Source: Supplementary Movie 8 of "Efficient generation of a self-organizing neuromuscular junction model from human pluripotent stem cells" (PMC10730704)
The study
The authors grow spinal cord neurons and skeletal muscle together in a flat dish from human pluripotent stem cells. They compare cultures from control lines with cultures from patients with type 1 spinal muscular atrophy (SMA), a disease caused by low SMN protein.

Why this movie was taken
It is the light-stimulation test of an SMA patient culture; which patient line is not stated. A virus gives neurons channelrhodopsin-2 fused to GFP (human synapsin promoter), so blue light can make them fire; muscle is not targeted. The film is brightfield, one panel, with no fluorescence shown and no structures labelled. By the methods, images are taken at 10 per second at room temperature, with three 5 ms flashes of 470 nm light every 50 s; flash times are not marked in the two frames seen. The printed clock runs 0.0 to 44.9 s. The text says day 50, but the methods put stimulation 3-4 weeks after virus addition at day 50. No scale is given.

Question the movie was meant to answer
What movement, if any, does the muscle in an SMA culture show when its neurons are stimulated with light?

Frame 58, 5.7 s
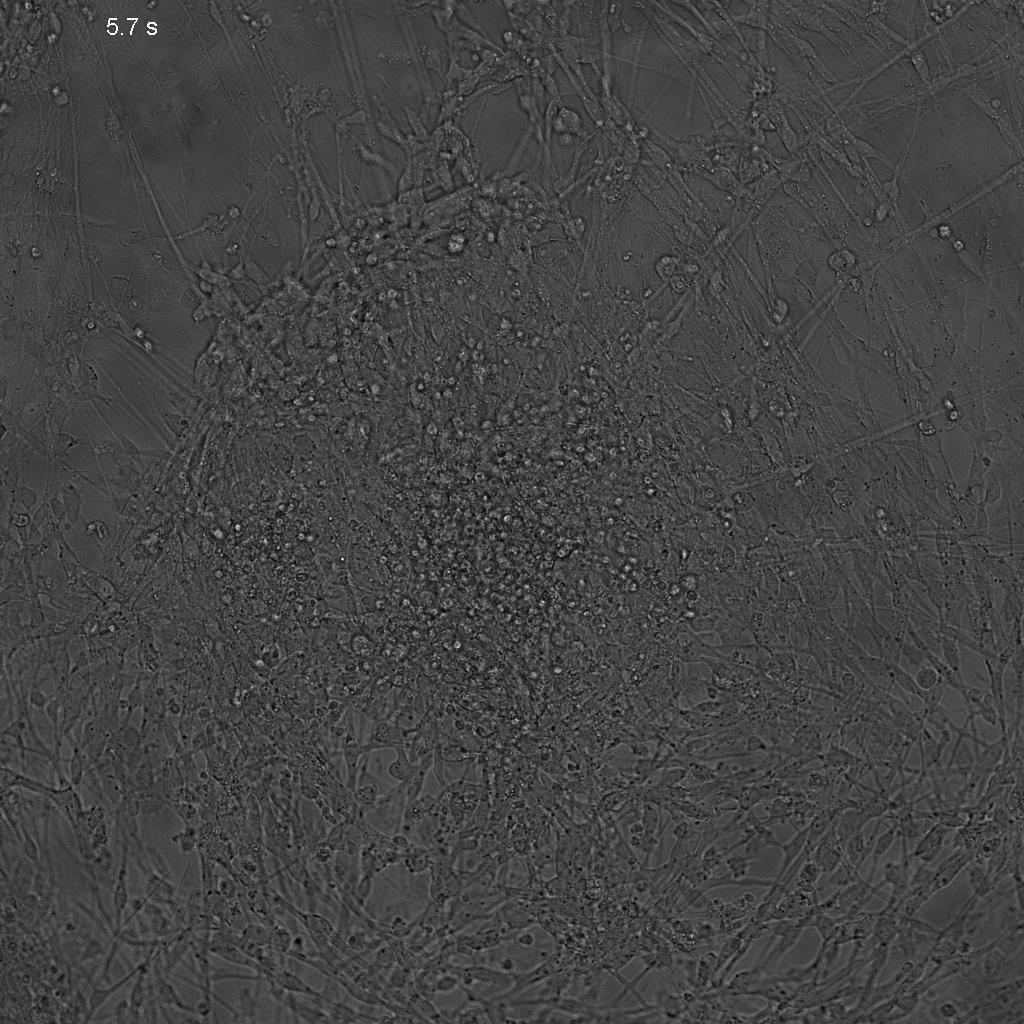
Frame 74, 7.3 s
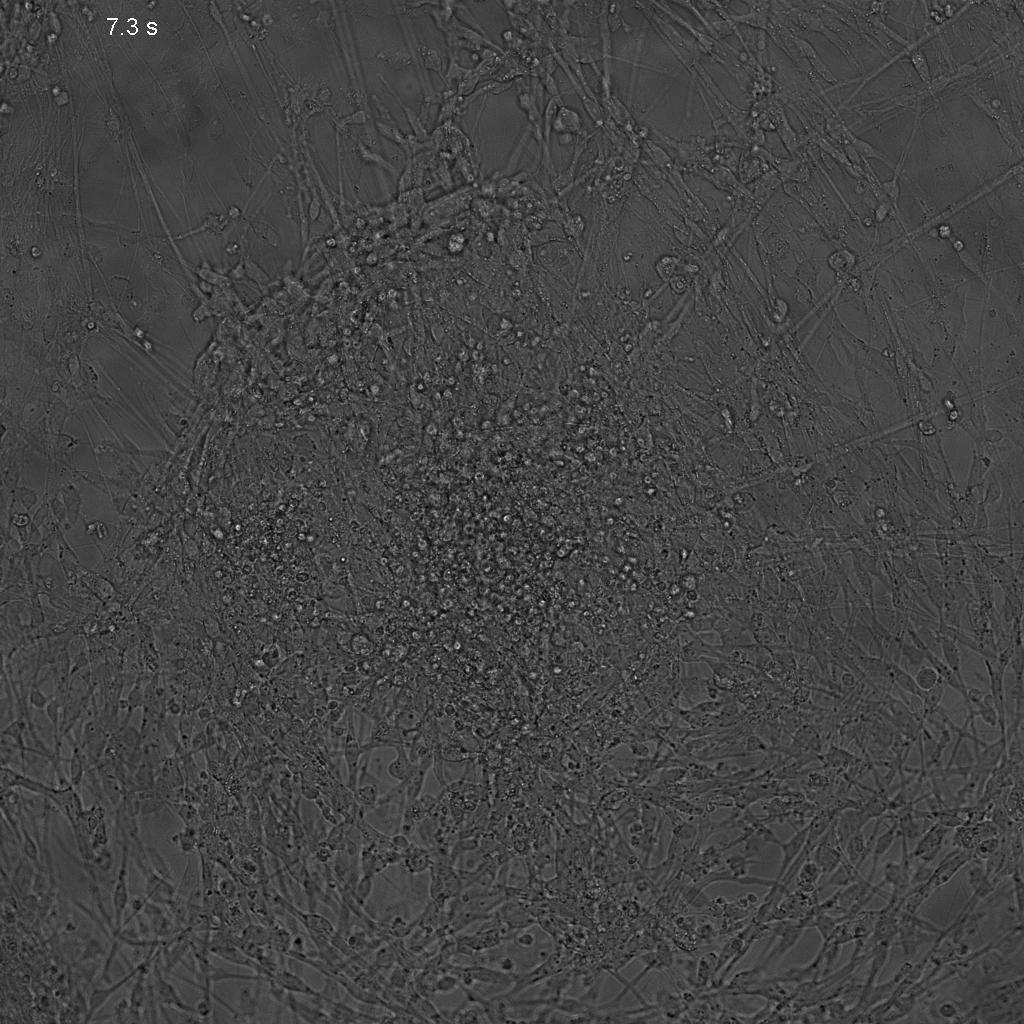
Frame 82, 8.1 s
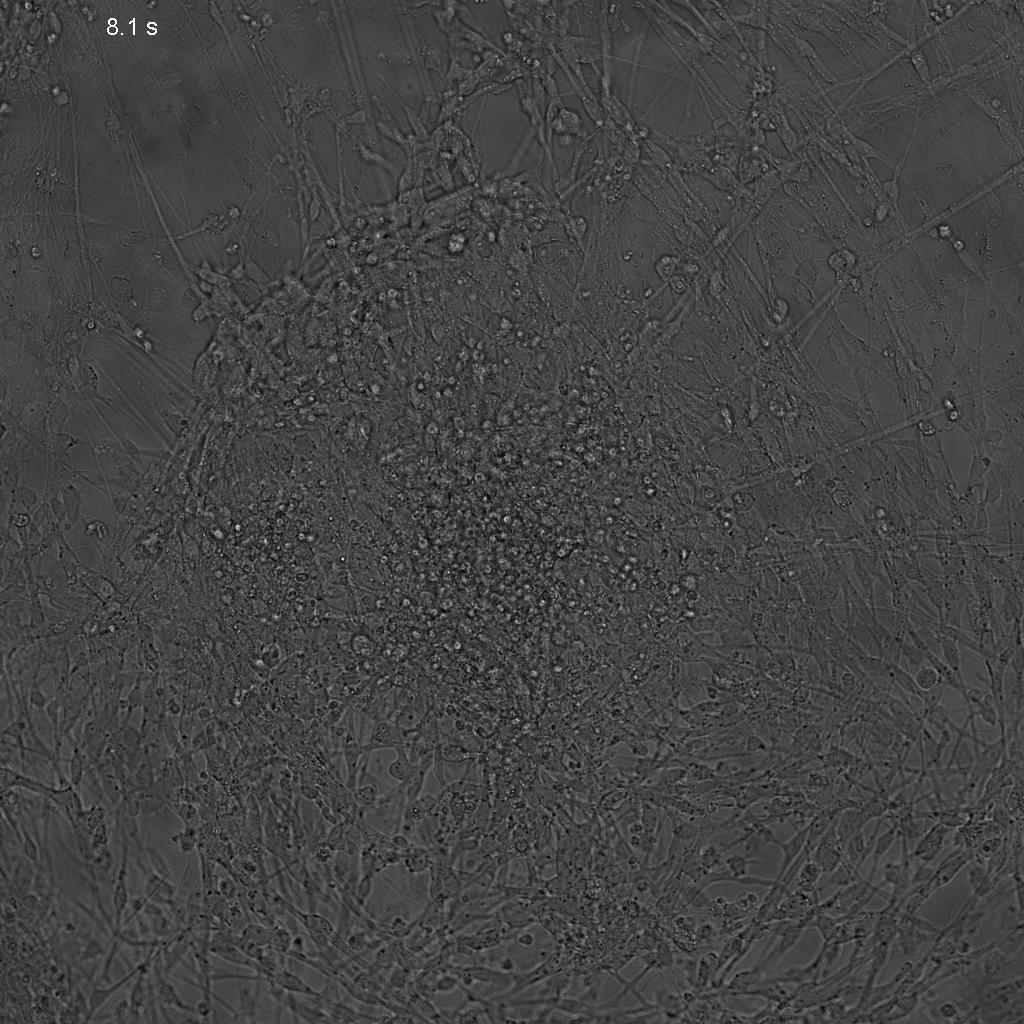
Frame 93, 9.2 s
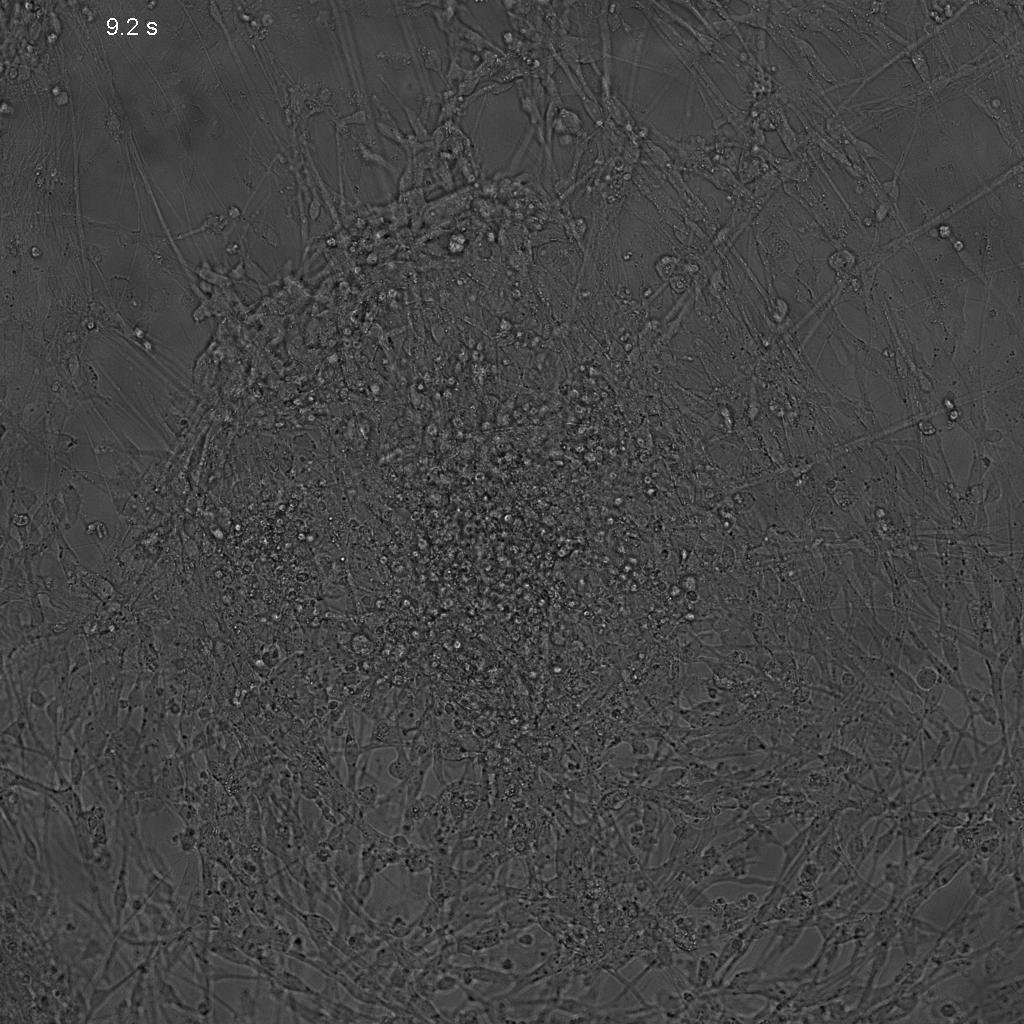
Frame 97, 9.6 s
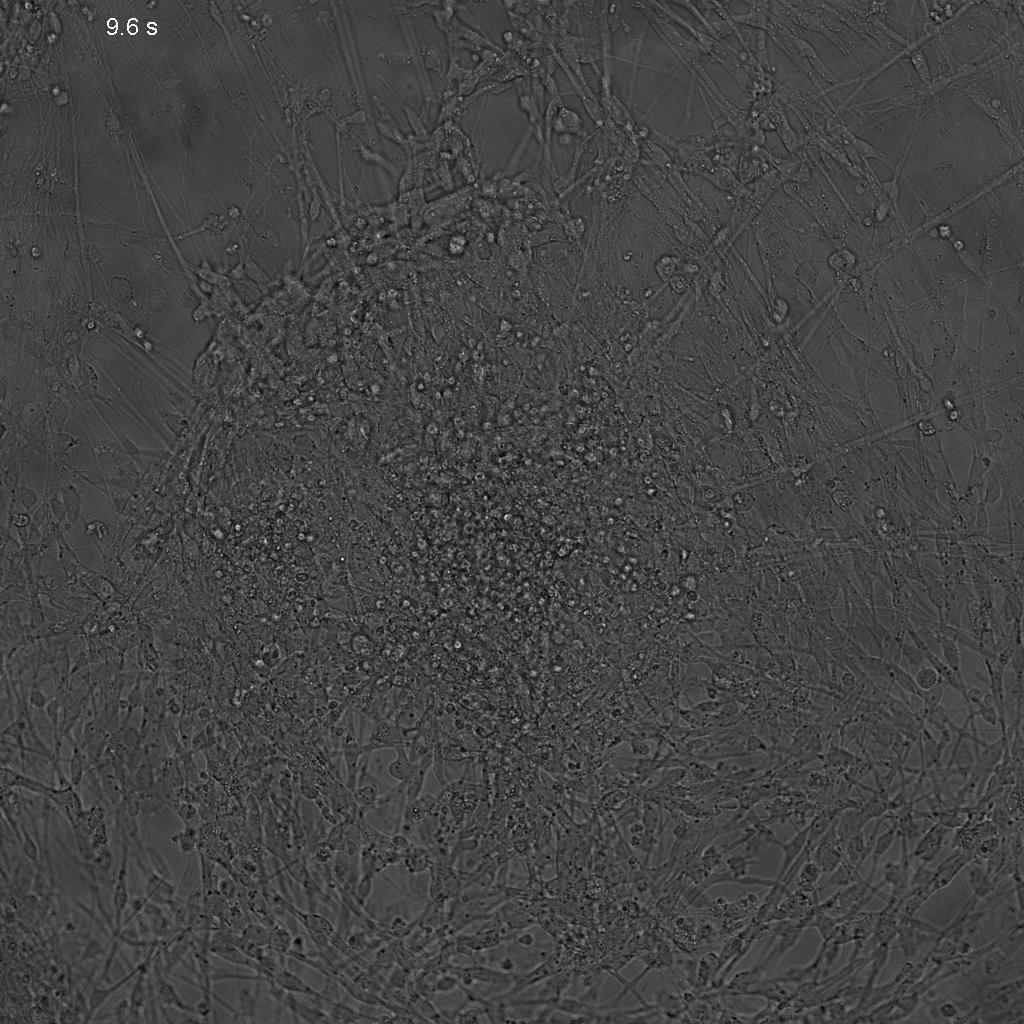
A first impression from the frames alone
The lower right flank and the mass may be weakly coupled: the flank's shared strokes come after longer intervals than its solo strokes. The notes put flank strokes at about 2.0, 6.6, 11.7, 16.3, 21.4, 26.5, 31.2, 36.4 and 42.8 s. Five of these (2.0, 11.7, 21.4, 26.5, 36.4) fall within about 0.2 s of a stroke of the mass. With some 15 mass strokes in 45 s, roughly one match would be expected by chance. The flank intervals that end in a shared stroke are about 5.1, 5.1, 5.1 and 5.2 s. Those that end in a solo stroke are about 4.6, 4.6, 4.7 and finally 6.4 s. Inference: the flank has its own clock near 5 s but is sometimes pulled into step with the mass, as weakly coupled oscillators would be. A shared motor axon, stretch transmitted through the mesh or electrical coupling could do this. The summary judged coincidences over all patches to be near chance, which could hide one coupled pair. The sample is small, the pair was picked after the fact, and the 26.5 s onset is only known to within a few tenths of a second.

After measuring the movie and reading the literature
Two muscle patches: coupling is within chance
In one film of a patient-derived nerve-muscle culture, two twitching patches twitched nearly together in 5 of 9 cases, which is not unusual once all the other patch pairs are considered, and the claimed longer wait before shared twitches did not hold up when re-measured.

What could not be tested comes first. This is one film with nine flank strokes. No cut, drug block or replicate exists for this field, so no cause can be assigned, and weak coupling cannot be excluded with so few events.

The first reader proposed that the twitching mesh at the lower right is sometimes pulled into step with the upper central mass, because shared strokes seemed frequent and followed longer waits.

The strokes are real. Tracking small blocks at 10 frames per second gave sharp jerks, nine in the flank and fifteen in the upper mass, close to the reader's times. At all 10 mass-only strokes the flank stayed near rest, and at all 4 flank-only strokes the mass did (maps). Shared strokes are therefore two active movements, not drag.

The timing argument fails. Four of 9 flank strokes fall within 0.15 s of a mass stroke and 5 of 9 within 0.25 s, against 0.9 and 1.5 expected. Alone, the pair is nominally unusual at windows of 0.15-0.3 s (p 0.006-0.05) but not at 0.1 s (1 of 9, p 0.43) or 0.4 s (p 0.11). Among 112 separated pairs it ranks fifth to seventh; about half of shifted data sets hold a pair as good (p 0.47-0.56). The flank leads in four shared strokes, the mass in one.

The longer wait is not confirmed. The mean difference is 0.07-0.18 s (p 0.38-0.49); medians lean the reader's way, but the longest interval ends in a solo stroke.

Against full independence, coincidences summed over all pairs exceed chance (p 0.0002-0.003). Split units and passive pull may explain part of this (inference). A local link is more credible: the lower mass edge matches 8 of 9 flank strokes (family-wise p 0.022 at 0.15 s, 0.11 at 0.25 s), and 9 of 9 upper-flank strokes follow a lower-flank stroke by 0.7-2.2 s, a window chosen after the fact. Drag and selection remain possible.

Light is a weak rival. The flank's roughly 5 s rhythm is no better locked to a 5 s grid than its shuffled intervals (p 0.21). Flash times are unknown: Supplementary Fig. S8f draws lines every 1 s, Methods says every 50 s.

In the control movie muscle moves together across the field and much less in the curare segment, so synchrony is visible when present.

The source paper already describes spontaneous, non-synchronous movement, without pair timing. Verdict: real strokes, coupling of this pair not supported.

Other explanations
(a) Weak coupling of flank and upper mass, about 12%. For: 4-5 of 9 matches against 0.9-1.5 expected. Against: 1 of 9 within 0.1 s; family-wise null; no clear interval difference; mixed lags.

(b) Passive drag of the flank by the upper mass or the reverse, under 3%. Against: near-baseline motion at all 10 mass-only and 4 flank-only strokes (maps of 12 events).

(c) Linkage of the flank with the adjacent LOWER mass edge (cluster 8), which can hold alongside the main explanation; about 25% that some of it is active. For: 8 of 9 flank strokes match within 0.15 s (1.4 expected), family-wise p 0.022; both stroke strongly at 1.92/1.93 and 31.08/31.12 s, 2 events. Against: family-wise p 0.11 at 0.25 s; motion there is small at several other flank strokes, as drag would give; noticed after the fact.

(d) Light flashes as common trigger, about 5%. For: flank times modulo 5 s have R = 0.84. Against: interval-shuffle p 0.21 and renewal p 0.30; the mass has R = 0.18; no 50-frame signature in brightness, contrast or motion. No flash is visible and the schedule is unknown, so this is not excluded.

(e) Drift, focus or duplicated frames, under 2%.

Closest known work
Nearest paper opened: PMC10730704 (the source; text passages, figures and supplements). Same: spontaneous, non-synchronous activity in this movie. Different: no patch-by-patch timing. What is left as new: only the stroke timings of these two patches and a test that does not support their coupling.

Seen as search openings only, not opened, so leads rather than tests:
PMC4672046: human stem-cell cultures with spontaneously contracting myotubes; a last attempt to read it was refused because calls had run out.
PMC5095645: spontaneous action potentials recorded from individual contracting rat myotubes; not SMA.
PMC8313529: mechanical communication between beating cardiac spheroids; similar idea, different muscle.
PMC9010850: general review of biological entrainment.

Seven searches were run, two of them largely off topic, so absence from print is not established.

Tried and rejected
First tracking run gave invalid values and the next no output; replaced by a check. First all-pairs test returned nothing and was rerun in a lighter form. A 5 s light-locked rhythm is not supported. A search for flashes in brightness found none, but no known flash was available to show the search would find one. Population synchrony: up to 9 of 17 units within 0.15 s at about 2.0 and 29.0 s, equal to the 99th percentile of the null, with drag and split units not removed; this speaks against full independence. Clusters 8 and 9: 12 matches, family-wise p 0.026 at 0.15 s but 0.48 at 0.25 s, not pursued.

